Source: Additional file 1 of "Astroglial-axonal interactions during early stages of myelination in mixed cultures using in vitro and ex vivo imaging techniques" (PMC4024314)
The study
The authors grow neurospheres from mouse striatum, label them with GFP and add them to myelinating cultures of mouse embryonic spinal cord, or transplant them into mouse spinal cord, to follow how the glial cells they give rise to interact with axons and other cells.

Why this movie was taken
It is part of the in vitro description of flat astrocyte-like cells next to a neurite/axon-like structure. Cells from the added neurospheres carry farnesylated GFP (fGFP), which labels membrane; it is shown here in greyscale, brighter meaning more signal. Cell type is judged by shape, not by a marker in the movie. The host culture is called wild type in the text but shiverer (a dysmyelinated mutant) in the figure legend. Single panel, widefield microscope, 40x air objective, 37°C. Imaging started at 22 days in vitro, one frame every 3 min, stated to last 21 h; the file's 270 frames would cover only about 13.5 h at that interval, so the exact timing is unsure. No clock or scale bar is visible in the first and last frames.

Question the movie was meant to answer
How do the membrane and shape of a flat astrocyte-like cell behave over time near a neurite?

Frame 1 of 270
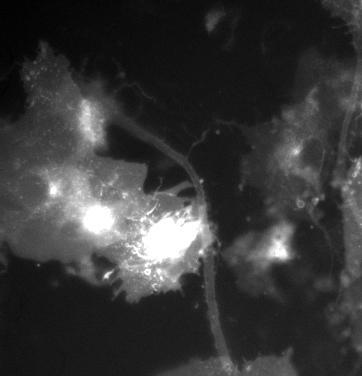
The system is a living network of glia and neurites. Neurosphere-derived cells have settled in a spinal cord culture, and several have spread into thin, astrocyte-like sheets. Farnesyl GFP is anchored by its lipid tail to the inner face of membranes, so it outlines lamellae, fine processes and vesicles. In spreading cells generally, actin polymerisation pushes the margin outward, while actomyosin contraction and adhesion turnover pull it back. Membrane traffic by endocytosis and exocytosis accompanies this. The movie asks how these activities play out when a flat cell lies beside a neurite.

At the start, an intensely labelled cell is already in contact with a long neurite-like strand. Its sheet abuts the strand broadly, and a narrow membrane band bridges to it just beyond. The sheet's far margin is jagged with short points, probably where adhesions hold it, while the neighbouring flat sheet has smooth, taut-looking edges that suggest tension. Small rings near the bright cell's body are probably large vesicles, perhaps macropinosomes. Its saturated centre reflects thick, membrane-rich cytoplasm and strong expression, hiding internal detail. The strand carries label too, so it may be a process of a donor cell, or a host neurite coated by donor membrane; its identity rests on shape. One frame cannot show which edges are advancing.

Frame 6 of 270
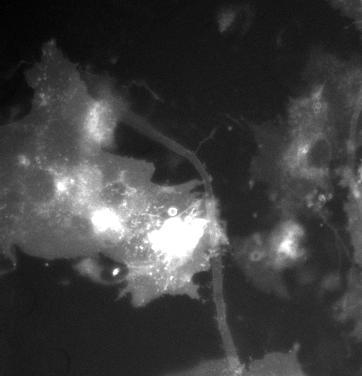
Over roughly 15 minutes, the intensely labelled cell reorganises its membrane locally while keeping its hold on the strand. The curved folds and thin projection above its body shorten or disappear, and a compact bright body then appears there and resolves into a large, hollow ring that persists. This order fits dorsal ruffles closing into a macropinosome, although cup closure itself is not seen, and a swollen endosome or a focus change could contribute. Rings near the lower margin meanwhile disappear and new ones become visible in neighbouring donor cells, so large vesicles turn over within minutes and are not peculiar to the cell at the strand.

The bridge to the strand broadens as the sheet fills in beside it, leaving only small gaps, probably through local actin-driven spreading. Beneath the neighbouring sheet, membrane rounds off a gap around a bright particle. The strand's course stays stable; its displacement is shared by the whole field.

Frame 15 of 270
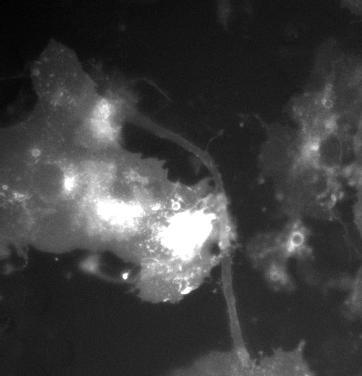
Over about 27 minutes, the intensely labelled cell remodels its free margin while keeping its contact with the strand. Membrane spreads across the notch beside the strand, leaving only a small hole, while the outer corner below withdraws and the jagged lower edge becomes a rounder arc. Short bright folds collect in this lobe, and a large one lies at the rim by the end, probably ruffles where protruding membrane lifts and folds back. The upper edge behaves differently: it becomes serrated toward the bridge, perhaps as membrane pulls back between adhesions. Protrusion and retraction are therefore local rather than coordinated into migration.

The neighbour reorganises too. Its bright body first dims a little, then spreads toward the intensely labelled cell to almost twice its area, perhaps as perinuclear membrane disperses, and a compact bright spot in its sheet opens into a ring. The large ring beside the intensely labelled body persists, with fine strands touching it for a time, possibly tubules or overlying folds. The donor cell across the strand develops a large dark-centred ring. These support vesicle formation or swelling in several cells, although focus may contribute. The strand keeps its course, with no sign that the remodelling pulls on it.

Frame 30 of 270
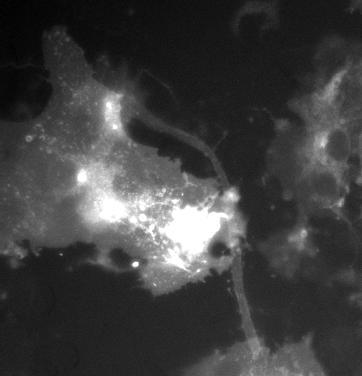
Over about 45 minutes, the intensely labelled cell gathers surface folds toward its body while its broad hold on the strand persists. The rim fold of the lower lobe is succeeded by branching ridges that reach toward the body; by the end they lie close to it and the outer lobe is smoother. This suggests ruffles carried inward by retrograde actin flow, though separate folds forming and dissolving could look similar. The lobe's margin also shifts from a rounded arc to a more angular outline, probably through uneven adhesion and retraction.

Large vesicles continue to turn over. The persistent ring is lost among membrane strands, new rings gather toward the neighbouring bright body and then give way to smaller spots, and the ring across the strand shrinks. Fusion, tubulation or fluid loss could explain this, but focus remains a concern.

Along the strand, the bridge's tiny gap closes while the lower hole widens, and membrane accumulates in a rounded swelling at the upper contact. The contact is being remodelled, not simply expanding.

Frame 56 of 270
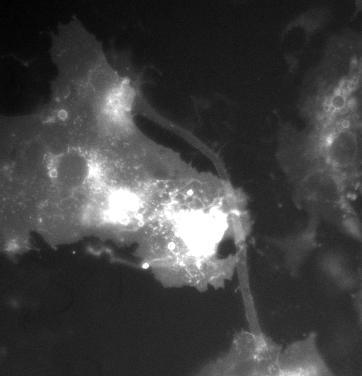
Over about 78 minutes, donor cells keep recycling surface membrane while the intensely labelled cell reshapes its contact with the strand. The clearest sequence is in the neighbouring sheet: a fine fold lines its upper margin, gives way within about 6 minutes to a row of small rings, then to one larger ring. This order strengthens the case for ruffles closing into macropinosomes that fuse, although closure and fusion are not seen directly. The cell across the strand repeats it in an outer lobe, well away from its probable nucleus: a bright ridge thickens and is followed by a cluster of rings. Late on, small rings also line the smooth, probably nuclear, oval in the neighbour.

In the lower lobe, folds condense as the margin pulls back, leaving thin fibres outside it; they then break into spots and small rings while the lobe re-spreads toward the strand. Contraction and protrusion thus alternate here.

Above, the sheet advances in steps and narrows the gap along the strand, while the rounded swelling flattens into a cuff of membrane. The lower hole changes shape but never seals, and the strand keeps its course.

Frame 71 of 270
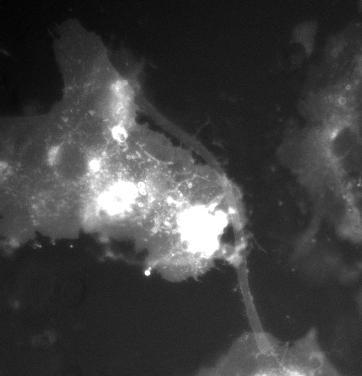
Over about 45 minutes, the continuous donor-cell sheet closes on the strand above the bridge while the intensely labelled cell loosens its hold below. The upper margin first bristles with short points, then fills into scalloped lobes, reducing the gap to a slit. Because the strand barely moves, this is sheet advance, probably actin-driven protrusion with filopodia-like points leading and lamella following. A smooth oval behind this margin becomes clearer; it may be a nucleus or a thin, vesicle-poor region.

The lower lobe first keeps its folds, then pulls away from the strand and rounds up, leaving a notch and a bright membrane clump still attached. This fits retraction around a persistent adhesion, and it reverses the earlier re-spreading.

The neighbour's bright body briefly hollows and refills, then small rings line its edge facing the intensely labelled cell. A large ring also forms late below the upper bright area, while rings across the strand shrink or fade, perhaps partly through focus. Vesicle turnover is therefore not synchronised between regions.

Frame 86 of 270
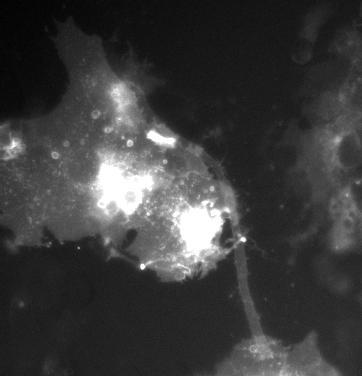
Over about 45 minutes, the donor sheet seals most of the slit along the strand and draws the strand toward itself. As the scalloped lobes touch it, the strand's upper course shifts toward the sheet by most of its own width within about 20 minutes, while its lower course holds. Adhesion followed by contraction of the sheet probably pulls it, though tension released within the strand could contribute. Membrane then overlaps the strand as a bright patch, leaving a small gap just above the bridge. A thick, intensely labelled bar appears abruptly at this new contact, probably stacked membrane in a ruffle or fold, though overlying material is possible.

The clearest vesicle sequence lies below the upper bright area: paired rings give way to one, which then sprouts radiating strands, shrinks and is succeeded by scattered small rings. This favours tubulation and membrane recycling after possible fusion. The neighbour's bright body spreads to engulf an adjacent spot, while a large vacuole-like hollow becomes clear within it.

Below, the intensely labelled cell's attached clump thins to a tether ending in a bright point on the strand, supporting retraction around a persistent adhesion. Membrane meanwhile encloses the gap under the neighbour into an oval hole.

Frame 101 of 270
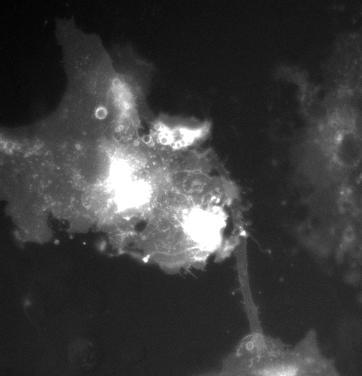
The bright bar at the upper contact becomes a site of intense protrusion and vacuole formation. Over about 45 minutes it thickens and grows spikes, small hollows open within it, and a thin veil spreads outward while the hollows enlarge and rings collect on its inner side. This argues against inert overlying material and fits a ruffling region feeding macropinosome formation, although a separate, vacuolated cell spreading there could look similar. As it expands, a dark notch opens beside it and the nearby strand contact becomes ragged with small gaps, so the earlier seal is partly reversible.

The oval hole under the neighbour first lengthens, then narrows to a slit and shrinks to a small opening as ridged membrane broadens around it. This suggests local lamellar spreading. The neighbour's bright body loses its visible hollow and becomes more compact. Higher in the sheet, a ring present from the start persists: its outline turns patchy for about 15 minutes, then it becomes sharper and more intense, perhaps as small vesicles join it or as it comes into focus.

Below, membrane re-spreads toward the persistent bright point on the strand, whose lower course remains stable.

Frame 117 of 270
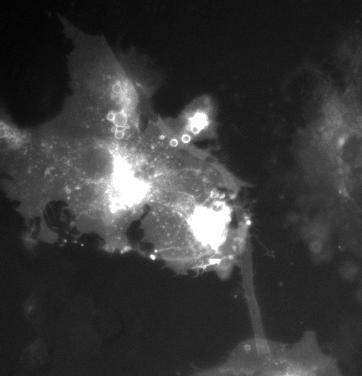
The protruding region at the upper contact now condenses as its vacuoles separate from it. Over about 48 minutes the vesicle cluster resolves into a row of distinct rings, two of which end up clear of the bright mass, which shrinks to a compact body within a thin outward veil. This fits large vesicles moving inward after formation, but the body-plus-veil shape also strengthens the possibility of a separate cell or fragment.

The opening under the neighbour enlarges within about 9 minutes, then extends toward the free margin. Its earlier narrowing was therefore reversible; the sheets probably pull apart where overlap or adhesion gives way. Another gap widens farther along the neighbour's margin, leaving fine strands across it.

Higher in the sheet, the large ring fades before a cluster of rings appears nearby. The smooth oval seen in the neighbour since the start, probably its nucleus, now lies directly against the bright body, suggesting that body is perinuclear endomembrane. As the bright mass withdraws, a straight band is revealed along the sheet's margin, ending in a pointed corner. It runs near the strand's earlier upper course, so it is probably the overlapped strand. Folds gather in the lower lobe.

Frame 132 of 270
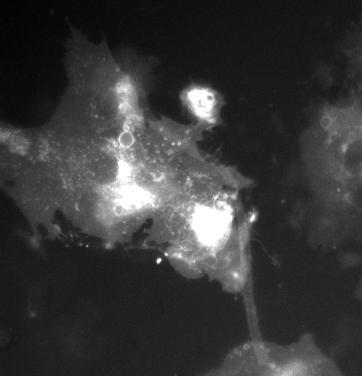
The compact body at the upper contact pulls away from the sheet, making a small motile cell or a shed fragment more likely than a ruffle of the sheet itself. Over about 45 minutes it stretches outward, leaves a vesicle-bearing neck trailing behind, then draws this in and rounds up with hollows inside, still touching the sheet at its tip. The two rings it left behind stay in or on the sheet and shrink within about 15 minutes to persistent bright spots. Macropinosomes in macrophages also shrink, as sodium and chloride leave and water follows (PMC9203271).

Higher in the sheet, two touching rings in the cluster give way between consecutive frames, about 3 minutes apart, to one clearly larger ring with small satellites, probably by fusion. This ring lasts at least half an hour and moves toward the neighbour's perinuclear body, consistent with inward transport, while that body reshapes into unequal lobes.

Below, the intensely labelled cell's lobe extends along the strand, reversing its earlier retraction. The neighbour's marginal gap narrows to slits. Above, the sheet edge beside the departing body frays into short points as it draws back. The strand's lower course holds.

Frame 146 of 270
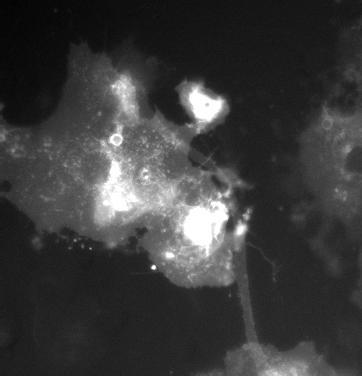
The intensely labelled cell loosens its contact with the strand. Over about 42 minutes its bright body draws inward, and the dark gap that already separated it from the strand widens by about half. Late in the interval, membrane condenses into a bright clump on the strand, with beads beyond it. The strand looks cut off there, but farther up it reappears: the sheet's margin withdraws and uncovers a translucent band with the strand's own width and faintness, crossed by thin fibres. The strand is therefore probably continuous beneath the membrane, and the clump is membrane left behind as the sheet peels away. The uncovered course lies about one strand width inside its former line, so the sheet has probably held it bowed. The lower course still holds.

At the sheet's far apex, the long point shortens to a blunt edge. Below, the lobe spreads into a smooth arc, and the opening under the neighbour closes to small holes, so retraction remains local.

The large ring shrinks steadily while a membrane strand projects from it, consistent with fluid loss and tubular recycling. The small motile cell or fragment widens its veil but remains near the sheet, its hollows reduced.

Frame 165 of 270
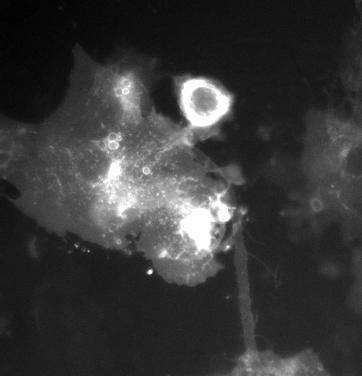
Over about 57 minutes, the intensely labelled cell continues to detach from the strand. Its bright body draws back and its lower lobe withdraws from the contact, so the dark gap between them doubles in area, crossed by thin membrane arcs. The bright clump on the strand dwindles to small spots, as expected if the sheet peels off and leaves membrane behind. A faint band still follows the strand's upper course beyond the clump, so the strand itself does not retract.

The sheet also shows a fuller macropinosome-like sequence: a curled fold near its centre closes into a clean ring, which then shrinks, probably losing fluid. Higher up, the persistent large ring gains a partner; the two stay pressed together without visibly fusing. The neighbour's perinuclear membrane thins and breaks into smaller patches.

The small motile cell or fragment changes abruptly at the end: its saturated body opens within about 6 minutes into a hollow nearly three strand widths across, irregular at first. Rapid vacuole swelling or fusion is likely, although a focus shift or an unveiled nucleus remains possible. Its veil has meanwhile spread back against the sheet, where bright strands radiate from the contact, perhaps folds under tension.

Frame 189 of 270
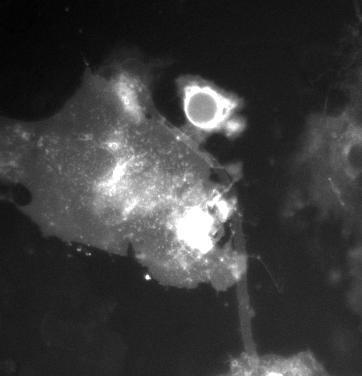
The intensely labelled cell re-establishes its hold on the strand, so the detachment I described last time was reversible. Over about 72 minutes its lower lobe sends a pointed process to the strand, thickens into a bright contact, then fills in as a broad lamella overlapping it. This looks like adhesion followed by actin-driven spreading. Higher up, a dark gap persists, and the strand's upper course shows clearly again as a band along the sheet's edge, with a hole beneath it. It has moved partly back outward, as if the pull on it has eased. The sheet's far apex retracts, leaving a fine fibre.

Inside the sheet, the paired rings give way to one ring among branching strands, which then shrinks. Strands also spread through the central sheet within about 24 minutes, before fine puncta predominate. This order supports tubulation and fission during membrane recycling.

In the small motile cell or fragment, the hollow becomes smooth and round and widens by about a third over 20 minutes, then starts to shrink. A passing focus shift is therefore less likely, and a swelling vacuole more so. The body extends lobes away from the sheet while the strands radiating from their contact dwindle to spots, suggesting weaker attachment.

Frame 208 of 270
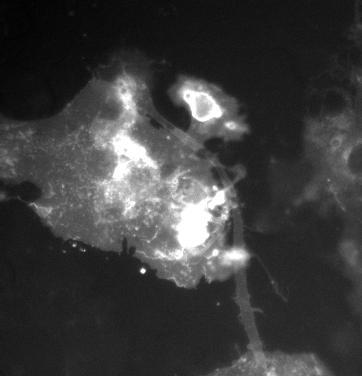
The small motile cell or fragment flattens outward as its great hollow shrinks. Over about 57 minutes its veil broadens while the hollow loses about 40% of its width, nearly all within the first half hour or so, and turns angular. A smaller ring presses against it, then is no longer distinct, perhaps by fusion. A nucleus would more likely widen as a cell flattens, so a vacuole losing fluid now seems likelier, though deformation or focus could contribute.

The neighbour's perinuclear patches gather steadily into a compact, branched mass, reversing their earlier dispersal, probably as endomembrane clusters inward. Late on, curved strands surround a rounded area beside the intensely labelled body, possibly surface folds over its nucleus.

The intensely labelled cell keeps its renewed hold on the strand. Loops and rings there condense into a bright band across it, while a notch cuts the lobe's margin and ridges form along it, suggesting retraction around a persistent adhesion. Short side projections become clearer on the strand, consistent with a living process.

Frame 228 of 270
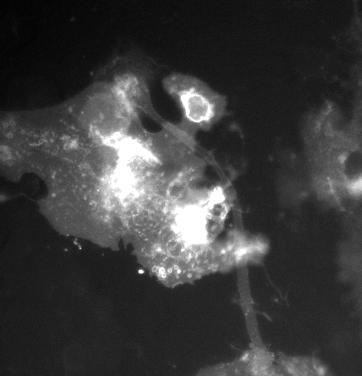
The intensely labelled cell now reaches across the strand rather than merely along it. Over about 60 minutes, membrane at the lower contact spreads as a veil that passes the strand's far side within about 12 minutes and enlarges there, with bright patches changing shape within it. Its soft outline suggests that the lamella rides over the strand, above the focal plane. The notch in the lobe's margin largely fills, so the retraction I inferred last time was brief.

The same lobe gives a clear macropinosome-like sequence: ridges move toward the rim and pile up there, then within about 9 minutes a cluster of small rings appears and persists. Unlike the earlier inward-moving folds, these vesicles probably form at the edge itself.

Higher up, a smooth, sharp-edged tongue of membrane grows from beside the neighbour's perinuclear mass to the upper bright area within about 40 minutes, probably one cell's lamella sliding over or under another's. The hooked process crossing the strand fades, and the hole beside the strand's upper course widens. The neighbour's mass briefly shows hollows, then becomes denser. The small motile cell or fragment withdraws its outer lobe, leaving faint remnants; its hollow rounds but keeps its size, so its earlier shrinkage has paused.

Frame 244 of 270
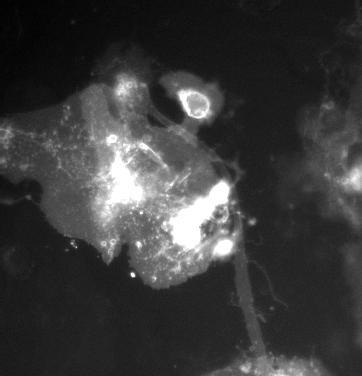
The intensely labelled cell draws back the membrane it had extended across the strand, so that crossing was brief. The veil beyond the strand shrinks within about 24 minutes, while its membrane condenses into a bright clump that moves to the cell's side. A narrow tip left pointing past the strand then gives way to a separate small body there, probably a pinched-off fragment. The strand barely shifts, suggesting the lamella collapsed and was pulled in without a strong grip. Higher up, the cell advances instead: membrane fills the gap beside the strand, and its bright body thickens toward it.

The rim vesicles in the lobe dwindle to spots within about 25 minutes, then a network of ridges forms. The neighbour shows a similar cycle starting: its lower margin ruffles, then two clear rings sit in a pointed protrusion there, again supporting macropinosome formation at an edge.

The neighbour's perinuclear mass thins into a narrow strand on one side, perhaps along its nucleus. The hole beside the strand's upper course narrows, reversing its widening. The small cell or fragment keeps its hollow.

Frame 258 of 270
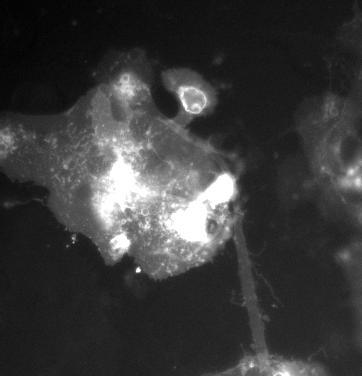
The intensely labelled cell takes back the membrane left from its brief crossing while it presses harder on the strand higher up. Over about 42 minutes the bright clump at its lower side shrinks stepwise, stretches along the rim and disperses, leaving no large remnant there, and the lobe's lower margin withdraws slightly. At the upper contact its bright body swells into a rounded knob against the strand, so cell mass may be shifting toward that hold.

The neighbour's two edge rings dwindle to spots within about 20 minutes. Near the end, a thick membrane mass with small hollows appears at the same protrusion within about 6 minutes. This suggests renewed ruffling and macropinosome formation at a repeatedly active edge, although closure is not seen.

Between the two bright bodies, small rings and puncta become denser. The long fold above shortens, curves and fades, fitting surface membrane flattening or being internalised. The small cell or fragment keeps its hollow, which acquires a small inner ring, and the strand's lower course holds.

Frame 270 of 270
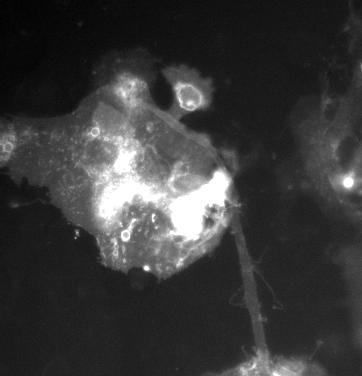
The neighbour completes the clearest macropinosome-like cycle of the movie. Over about 36 minutes, the membrane mass at its repeatedly active edge opens within about 6 minutes into a large ring with smaller ones, as the edge flattens and spreads across the notch toward the intensely labelled cell. A small ring then presses against the large one and is no longer distinct, probably by fusion. The remaining ring shrinks and finally grows a beaded strand toward the neighbour's perinuclear membrane, consistent with fluid loss and tubular recycling. Higher up, a bright spot also opens into a ring.

The intensely labelled cell keeps hold of the strand, but its knob narrows, small gaps break up the contact below it, and a late fold curls above its body. Ridges gather along its lower margin. The small cell or fragment's veil becomes serrated, suggesting uneven retraction.

Across the movie, these donor cells renew membrane and contacts locally while the strand's lower course stays stable; no myelin-like wrapping is seen.

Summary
Flat donor-derived cells keep a largely stable position while remodelling their membrane. Local spreading and retraction, probably driven by actin and adhesion turnover, reshape the margins, while folds and large vesicles suggest ruffling, macropinocytosis and recycling. Times assume 3 min per frame and would lengthen if the run lasted 21 h.

The intensely labelled cell starts on the strand. By 2.8 h the sheet has filled much of the space beside it, and between 3.5 and 4.3 h it seals most of the upper slit and draws the strand's upper course inward. A bright mass there separates by 6.6 h as a small cell or fragment. The lower lobe detaches by 8.2 h, re-attaches by 9.4 h, reaches past the strand's far side from about 10.6 to 11.7 h, then withdraws. Meanwhile the sheet's apex retracts and perinuclear membrane regroups. The strand is probably continuous throughout: its upper course is overlapped, then uncovered again from about 7 h.

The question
The movie answers the descriptive question clearly: the membrane is highly dynamic, but shape changes are local and often reversible, and the cells do not migrate away. Frames 15–86 show spreading and closure on the strand, frames 132–189 show release and re-attachment, and frames 208–244 show brief crossing and withdrawal. Ring and fold turnover recurs throughout, with the fullest sequence in frames 257–270.

The movie only partly explains the strand's role. Similar vesicle turnover occurs away from it, so contact is not evidently required. Widefield imaging cannot settle whether membrane lies over or under the strand, saturation hides cell borders, and identities rest on shape. Sustained wrapping is not seen.

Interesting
1. Large rings follow folds, lose neighbours, shrink and grow strands. One ring halves in diameter over about 100 minutes (frames 121–154), and the fullest cycle runs in frames 257–270. This could be macropinosome maturation, balancing membrane uptake with recycling; in macrophages, ion and water loss shrinks macropinosomes and facilitates budding through tubular extensions (PMC9203271). I am fairly confident of the sequence, but less so of the mechanism. Fluorescent dextran uptake with Rab5 and Rab7 markers, plus the Na+/H+ exchange inhibitor EIPA, would test it.

2. A vesicle-filled body separates from the sheet after frame 117. A hollow opens in it within about 6 minutes (frames 163–165), widens for about 20 minutes, loses nearly half its peak width by frame 200, then persists to frame 270. The body could be a motile cell emerging from beneath or a shed cytoplast, and the hollow is more likely a vacuole than a nucleus. I am confident that it separates, but unsure what it is. A nuclear dye and confocal imaging would distinguish these.

3. The sheet seems to pull on the strand. When its lobes touch, the strand's upper course moves inward by most of its own width within about 20 minutes (frames 70–77), stays bowed, and returns near its first line by the end, while the lower course moves less. I am confident of the movement; adhesion and contraction as its cause are a guess, since tension within the strand could change too. Traction-force imaging, paxillin and F-actin labels, myosin inhibition and axonal markers on the strand would test it.

